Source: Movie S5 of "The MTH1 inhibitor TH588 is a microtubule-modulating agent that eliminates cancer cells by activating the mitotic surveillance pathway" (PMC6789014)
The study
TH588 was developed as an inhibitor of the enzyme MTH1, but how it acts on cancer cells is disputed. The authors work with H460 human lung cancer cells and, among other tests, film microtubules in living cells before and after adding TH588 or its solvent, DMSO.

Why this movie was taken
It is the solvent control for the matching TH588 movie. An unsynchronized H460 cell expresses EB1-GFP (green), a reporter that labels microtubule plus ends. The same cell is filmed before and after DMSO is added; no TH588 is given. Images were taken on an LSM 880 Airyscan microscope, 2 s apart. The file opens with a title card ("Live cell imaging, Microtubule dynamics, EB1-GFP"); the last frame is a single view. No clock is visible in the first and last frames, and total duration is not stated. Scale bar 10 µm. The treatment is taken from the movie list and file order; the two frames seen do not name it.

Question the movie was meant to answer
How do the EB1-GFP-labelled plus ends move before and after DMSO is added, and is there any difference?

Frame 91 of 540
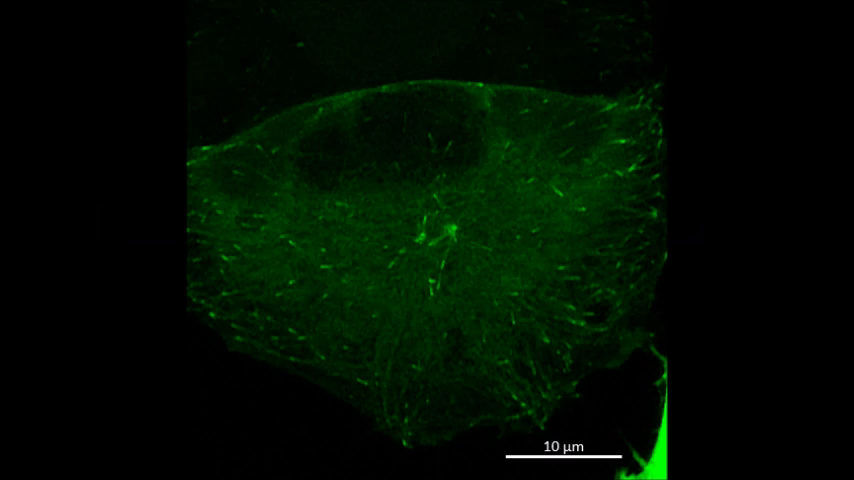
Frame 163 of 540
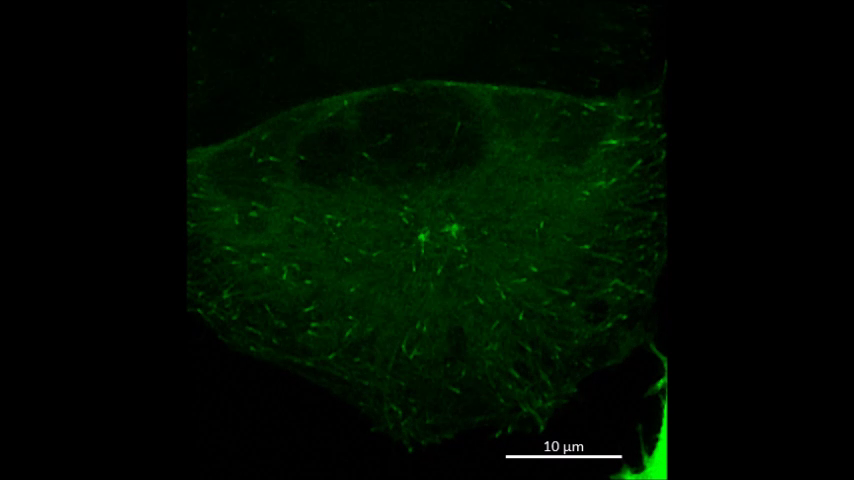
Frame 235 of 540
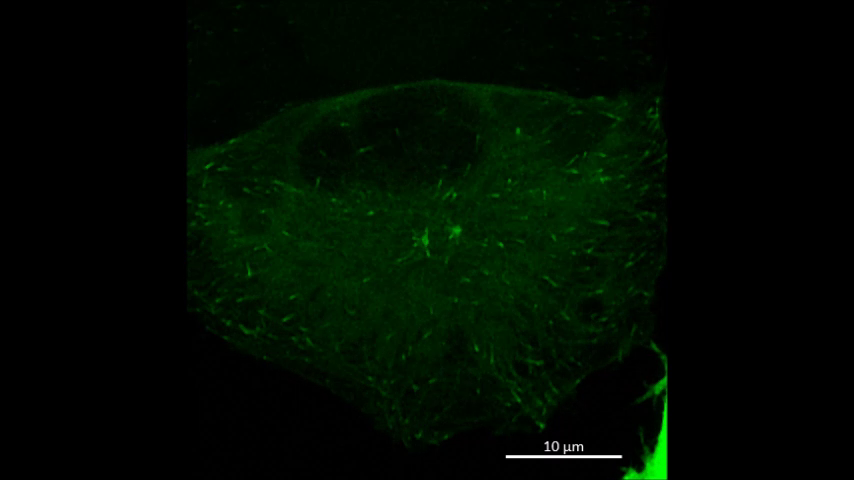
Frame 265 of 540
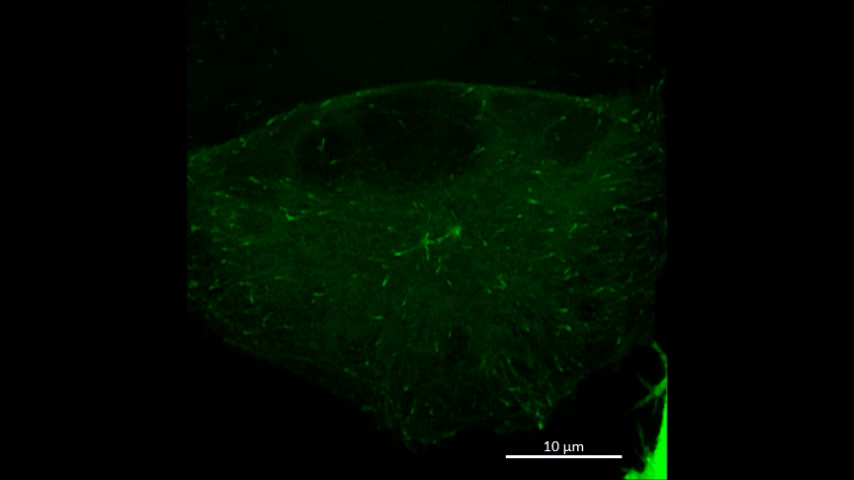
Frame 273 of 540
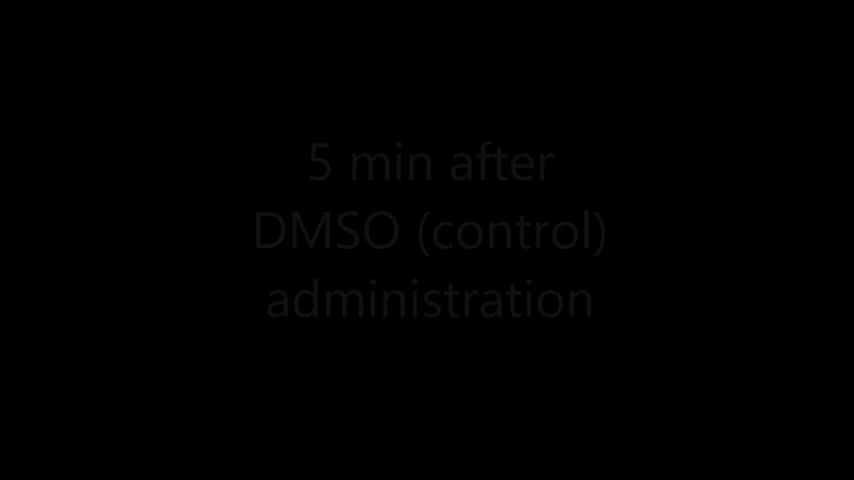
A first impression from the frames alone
Two separated foci become one bright focus with a dim partner that moves closer. Seen: before DMSO, two bright foci lie 2.6 to 2.9 µm apart and drift slightly apart (frames 91 to 265). When the cell returns at frame 361 there is one clear focus and a diffuse patch beside it. Their projected distance then falls from about 1.8 to 1.1 µm by frame 535. Established: interphase centrioles in other cultured cells can split and rejoin (PMC5918241). Inference: the pair may be rejoining. Otherwise it has tilted or one member has left the thin optical plane, helped by a possible refocus, since the field also shifted across the unfilmed gap. The continued approach within the second run is harder to blame on one refocusing step, but slow tilt remains possible. The notes already describe this; it is the largest layout difference between the two halves, and one cell cannot link it to DMSO.

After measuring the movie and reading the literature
Split centrosome pair looks closer after solvent gap
In one solvent-control cell, two centrosome spots seen 2.6 to 2.9 micrometres apart come back after a filming gap as one clear spot and one dim one, 1.8 falling to 1.1 micrometres apart in the flat image; whether they truly approached in depth as well cannot be tested.

Three tests that a claim of rejoining needs cannot be passed here. There is no depth information, no centriole marker, and no mock addition. A substitute test, whether comets stream from the dim partner, came out against it: its outflow was no higher than at sham positions, although the test is weak, since it also scored low on an obvious focus.

What is seen, in one of one cell. Animal cells in interphase usually keep their two centrosomes together, but a pair can split and rejoin. Before DMSO, two compact EB1-GFP foci with comets around each lie 2.6 to 2.9 µm apart and drift slightly apart. After the unfilmed gap there is one clear focus and a dim, mostly broader partner on the same side. Each run holds 30 independent images, 60 s. In non-overlapping blocks the distance runs 1.80, 1.58, 1.33, 1.20, 1.32, 1.08 µm (p=0.011, six points), so most of the fall is early and it briefly reverses. Field drift is negligible. Fixed partners simulated in the same noise, with the same brightness and width changes, never gave so steep a fall (0 of 13), while simulated approaches were recovered. The projected approach is therefore supported, although sham fits can find shoulders of up to about 0.6 times background.

What is inferred. The focal plane probably changed across the gap: the field jumped 2.5 µm, the nucleus looked less dark, and the partner is dim and broad. Yet a constant true separation would put the partner more than 2 µm out of plane and moving deeper, while it became no dimmer and, late on, narrower. Single foci moved about half a micrometre a minute before DMSO. Against ordinary wandering, the pair's distance changed faster afterwards than before (0.60 against 0.22 µm in 30 s). I put partial rejoining with defocus at about 50%, pure tilt at 30%, and a patch that is not the old partner at 20%.

Nothing links this to DMSO. The one comparable movie, S4, shows one compact centrosome throughout. The source paper reports plus-end speed, and centrosome separation only in mitotic cells. Splitting and rejoining of interphase pairs is already shown in live 3D imaging of four human lines, and unlinked pairs wander at similar distances. What remains is a flat, fast-sampled example in one H460 cell. A z-stack with a centriole marker would decide; a constant 3D distance would refute rejoining.

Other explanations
1) Tilt or defocus at constant 3D distance, about 30%. For: field jump, changed nuclear contrast, dim broad partner, and change faster than before. Against: depth needed versus a partner that stays visible and narrows. 2) The dim patch is not the old partner but comets, Golgi-linked or other microtubule ends, about 20%. For: broad, crossed by comets, no specific comet outflow. Against: persists in three 20 s medians at 155 to 165 degrees, best z about 7, 9 and 5. 3) Fading or changing width biasing the fit: not supported, 0 of 13 simulations. 4) Field drift: rejected, at most 0.35 px. 5) Effect of DMSO or medium addition: untestable, n=1, no mock.

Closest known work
Nearest: PMC5918241 (opened): live 3D confocal imaging in Cal51, HeLa, RPE and U2OS shows interphase pairs splitting and rejoining, often repeatedly, frames 8 to 24 min apart. Same: reversible splitting over about this distance, without drug. Differs: centriole/PCM markers, 3D, other lines, slower sampling. PMC4441491 (opened): C-Nap1 KO RPE1 centrosomes move back and forth, mean 2 µm, rarely beyond 3.5; wild type 0.5 to 1.0 µm. PMC7262599 (opened): separated late-G2 U2OS centrosomes congress after Eg5 inhibition; other trigger, larger distances. PMC9597181 (opened): review of cohesion. Left as new: only a 2D, 2 s example in one H460 cell.

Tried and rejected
Drift. Fading or width change biasing the fit. Random shoulders: of six sham starting angles, five gave no approach and the sixth slid onto the real partner. Comet outflow as proof that the partner nucleates microtubules: tried, came out against (partner 0.070, shams up to 0.129), and the test itself is weak, giving only 0.083 for the obvious main focus before DMSO. Literature searches for EB1 live pair imaging and a DMSO effect found nothing closer. The first crop missed the second-run foci because of the field jump, redone in a check.

